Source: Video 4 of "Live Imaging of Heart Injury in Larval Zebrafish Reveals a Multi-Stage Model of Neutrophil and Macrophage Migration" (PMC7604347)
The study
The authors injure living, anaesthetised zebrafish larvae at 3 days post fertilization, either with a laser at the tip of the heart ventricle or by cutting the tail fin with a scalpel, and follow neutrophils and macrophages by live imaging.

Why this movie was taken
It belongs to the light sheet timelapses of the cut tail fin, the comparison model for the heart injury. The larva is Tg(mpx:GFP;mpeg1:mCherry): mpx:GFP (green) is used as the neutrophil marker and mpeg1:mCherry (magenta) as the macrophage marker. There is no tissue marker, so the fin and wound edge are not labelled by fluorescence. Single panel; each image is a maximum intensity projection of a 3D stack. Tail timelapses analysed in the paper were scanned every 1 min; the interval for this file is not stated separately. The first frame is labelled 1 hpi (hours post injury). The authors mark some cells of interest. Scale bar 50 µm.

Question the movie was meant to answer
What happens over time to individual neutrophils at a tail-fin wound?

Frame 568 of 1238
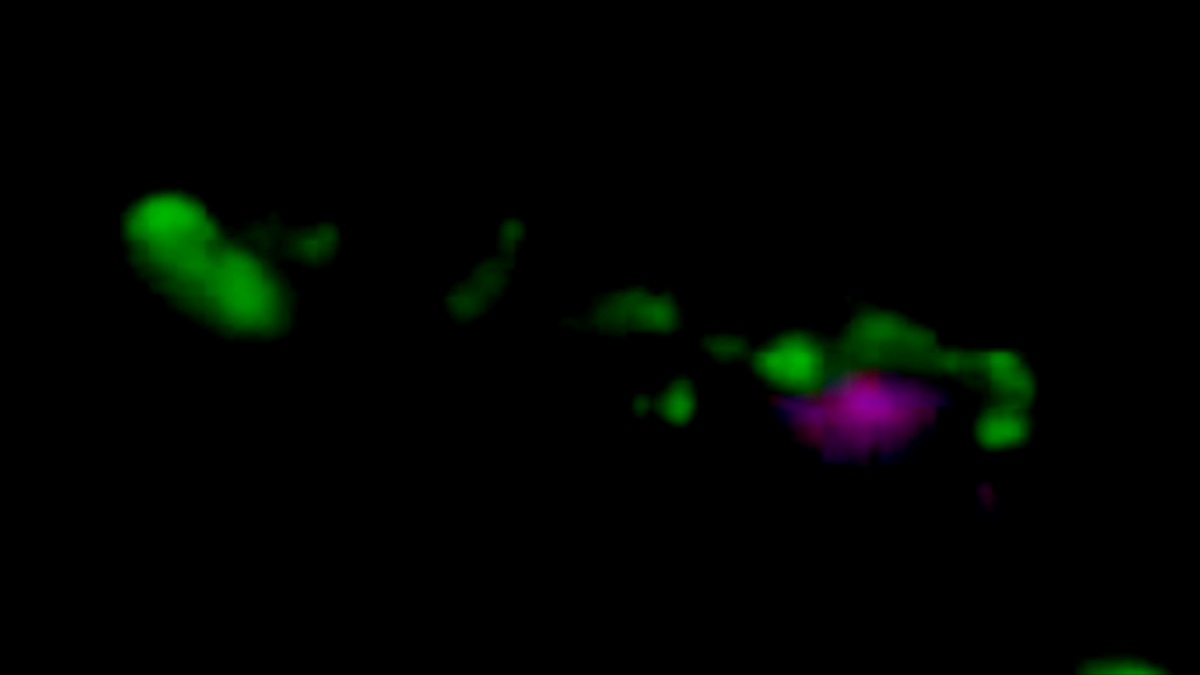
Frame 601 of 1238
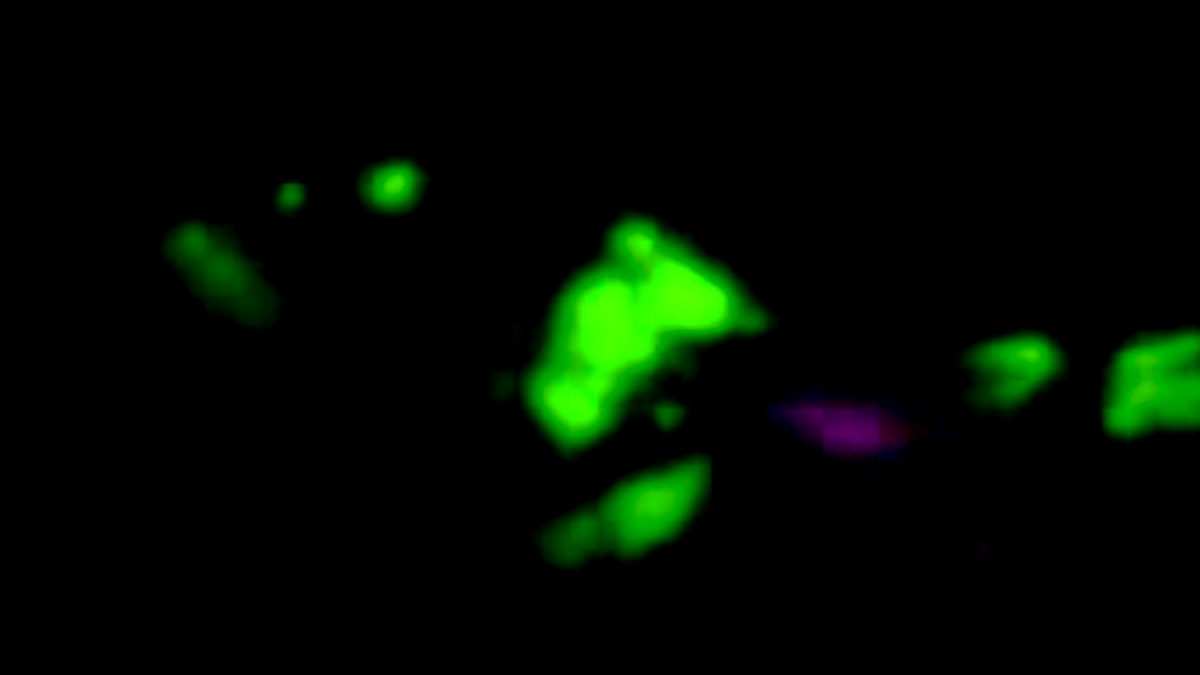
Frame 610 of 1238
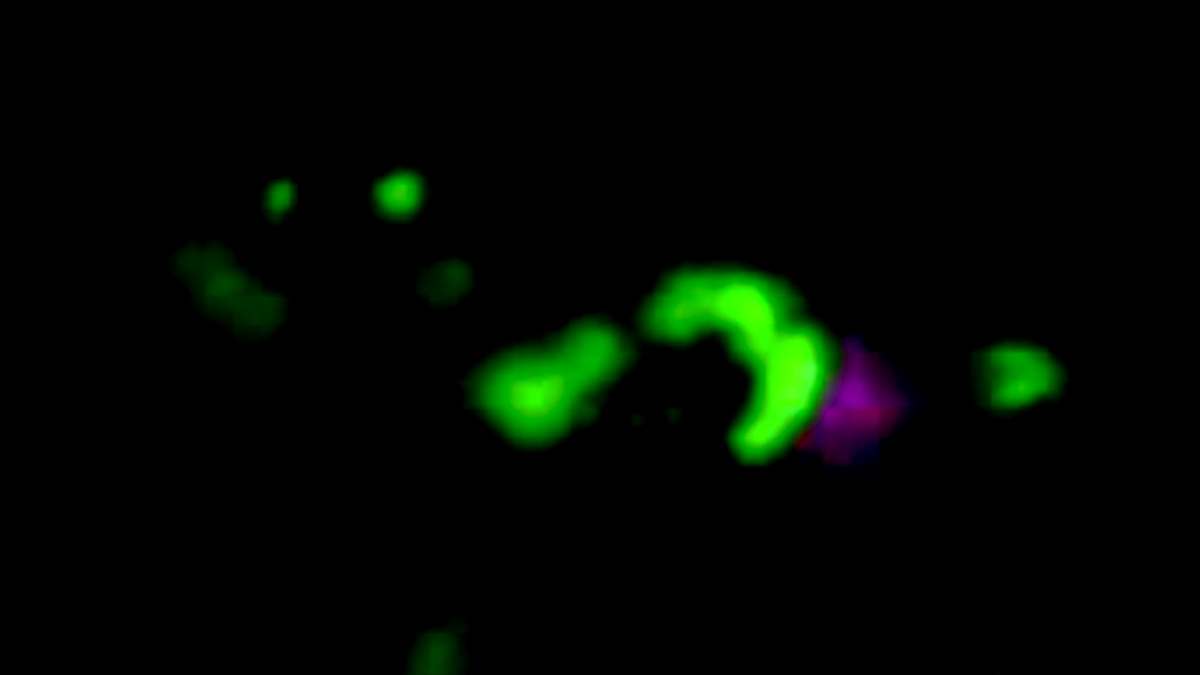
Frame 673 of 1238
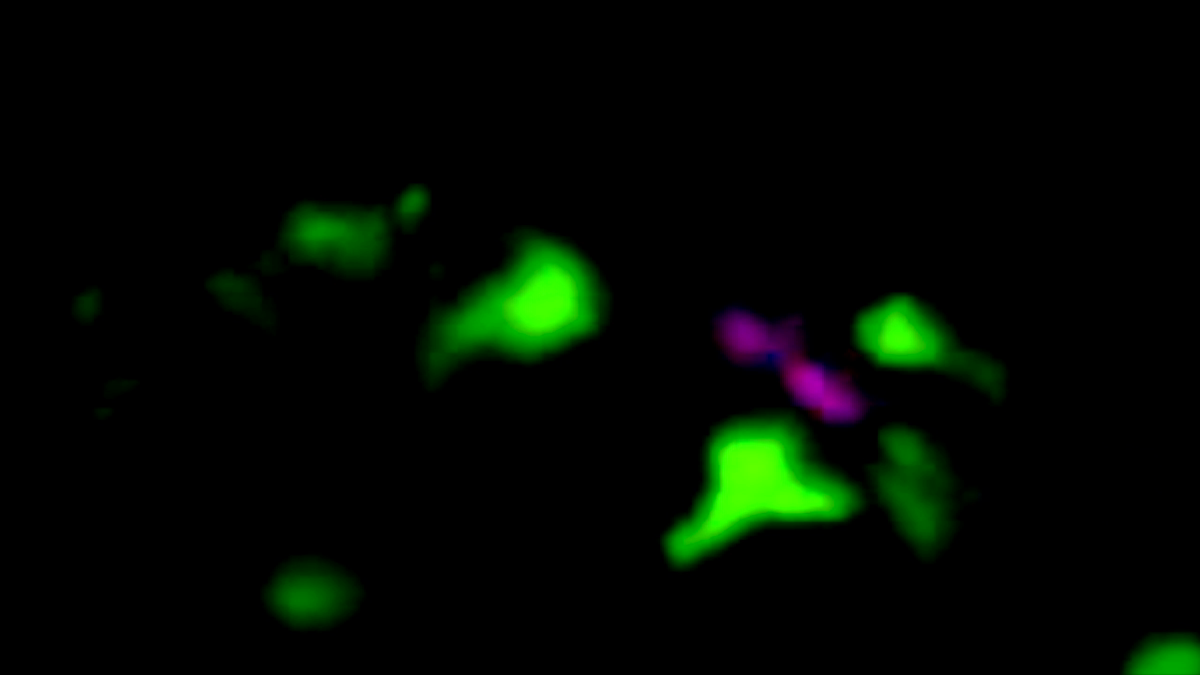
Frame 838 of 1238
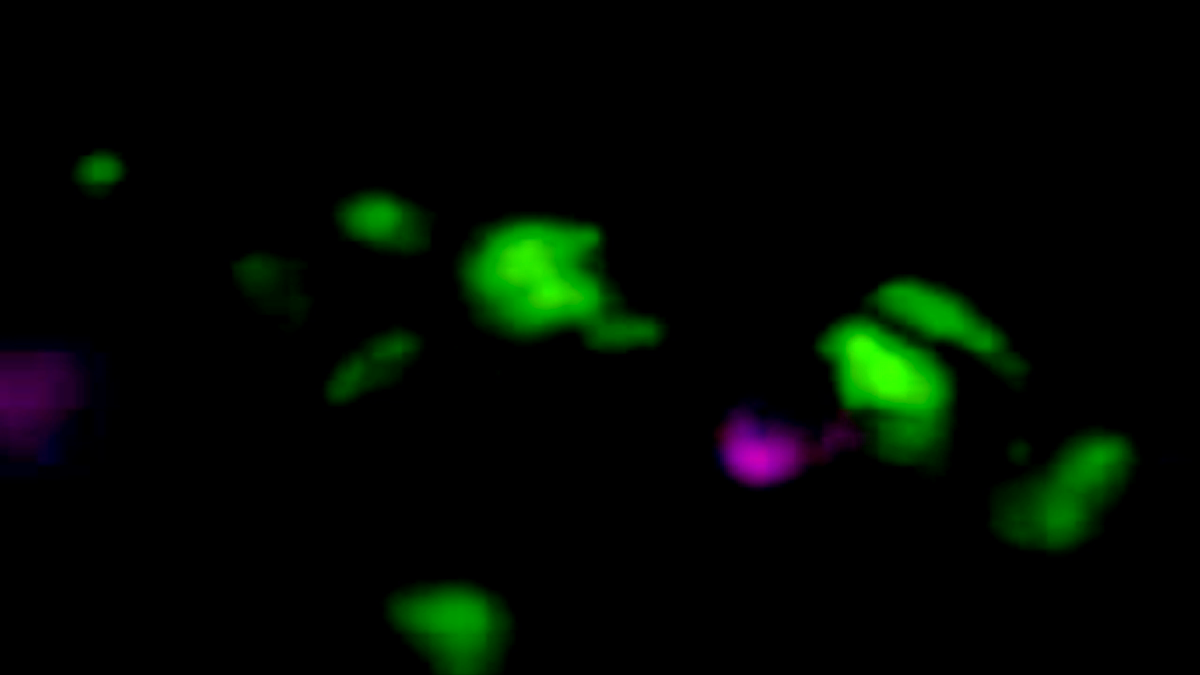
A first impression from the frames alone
The dying cell's main body empties while the small bodies beside it brighten and stay sealed. Within two scans the main body loses about three-quarters of its GFP. Pieces beside it that were faint at 568 are bright, round bodies at 601 and 609 and keep their signal while the main body goes on fading. Simple lysis should dim everything, and classical apoptotic fragmentation should leave pieces of similar concentration. Cytoplasm may be squeezed into blebs that pinch off before the main membrane fails, giving a mixed death: apoptotic-type bodies plus a leaky remnant. The two products could signal differently, with sealed bodies lasting and the remnant releasing contents. The first marked cell behaved differently, splitting into a long-lasting sphere and beads, so at least two death patterns may coexist at one wound.

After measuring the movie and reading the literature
Dying neutrophil fades; one shed piece brightens
At a cut fish fin, one dying neutrophil abruptly lost about three-quarters of its visible green signal while one separate small piece beside it became compact and about three times brighter before dimming; whether the piece is sealed or only moved into better view cannot be told from this movie.

Sealing, leakage and the mode of death cannot be tested in this movie: there is no membrane dye, no death marker and no raw stack. What remains is one cell, 1 of 3 arrow-marked neutrophils, seen as a clipped projection.

That neutrophil, at the fin wound edge, drops from 1387 to 329 (thousand displayed units) in two scans and then drifts to 39 by frame 673. Its earlier shape changes covered a two-fold range, so the four-fold, lasting drop stands out. Beside it, piece A rises from a peak of 68 to about 226 over eight scans, and its local sum from 67 to at least 217, at nearly constant visible area. It holds to about 664 and then dims. This part of the observation is confirmed.

The second piece, B, is not secure. It swings up to five-fold between successive scans. Two beads in the same field at the same time do not brighten: one varies about two-fold and then falls to 20-24, the other fades from 53 to 32. The large sphere that was steady before is hidden during the key scans, so it is not a same-time control.

The origin of A is also less certain than it first looked. Pieces trail behind the cell at 451-457, but pieces touch it again at 463-469, and a faint link is visible at 568. Most of A's rise comes after that link, and both pieces gain only about a fifth of what the body loses. Squeezing of cytoplasm into sealed blebs is therefore not shown.

The best reading, at about 45%, is a breaking-up cell whose body leaks while a detached piece rounds up. The display is cut at black (89% of pixels are zero), and under an assumed cutoff a constant-content blob that halves its area looks three times brighter. The assumption is not measured. Movement in depth, about 30%, explains constant size, travel and flicker; the sharpness test against it is weak.

In Video 5, two pieces of one dying macrophage brighten almost two-fold and persist, out of seven tracks of five or more scans; four of the other five end dimmer. It may be the same larva.

The source paper says only that a few neutrophils and macrophages die at tail wounds; figures 2, 3, 5, 7 and 8 show no dying neutrophil. PMC8298094 already shows wound neutrophils budding cytoplasm, releasing debris and losing green. What is left is one compact piece brightening beside a fading body. Raw volume sums with an impermeant dye would decide it.

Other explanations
1. Depth or stack-edge movement, about 30%: body leaves and piece A enters the imaged depth. For: rising peak at constant visible size; A moves as it brightens; beads flicker up to 5-fold between scans. Against: the body stays in place and fades over about 25 scans. The edge-sharpness test showed no clear fall (0.044 to 0.039-0.069) but is weak, because the measure rises as objects shrink.
2. A is another cell's fragment or small body arriving, about 12%. For: at 577 a bright spot sits on the dim piece, at 580 only the spot remains. Against: scan-to-scan position is continuous.
3. Transfer of GFP before sealing, about 6%. For: link at 568. Against: later rise.
4. GFP brightness change (pH, oxidation), about 5%. Against: two mCherry pieces also brighten; mCherry is less pH sensitive (established knowledge).
5. Global illumination or display change, about 2%: same-time C1 and C2 do not rise with A.
Two coexisting death patterns: not shown; all three marked cells give pieces, in crowded fields.

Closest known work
Nearest, PMC8298094 (passages opened): mpx:GFP neutrophils at zebrafish tail wounds stretch, bud and release cytoplasmic balloons plus debris; balloons grow as the body shrinks, become PI positive and lose green; debris loses fluorescence. Same: wound neutrophil breaking up with GFP loss. Left as new: in one cell, a small compact piece that brightens while the body fades.
PMC12401683 (passages opened): cultured macrophage apoptotic bodies stay intact briefly, then lyse; no in vivo neutrophils.
PMC5105078 (passages opened): drug-treated or morphant wound neutrophils smaller and rounder, TUNEL; nothing on pieces in the passages read.
PMC7372224 (passages opened): swarming and calcium; nothing on piece brightness in the passages read.
Search abstracts only, not opened: PMC4490561, PMC6079026.

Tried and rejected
Repeated frames: freeze at about 475-565 excluded; the window 568-673 is live. Global drift: same-time beads do not rise with A. Plain shrinkage without clipping: does not fit rising sum at constant area. Conserved displayed GFP: total falls by more than half. Bead B as a second case: dropped because of 5-fold scan-to-scan swings. Clean replicate in the third marked cell: none, crowded. First-cell sphere as a same-time control: unusable after 565. General brightening of shed pieces: not supported (2 of 7 longer Video 5 tracks persist and brighten).

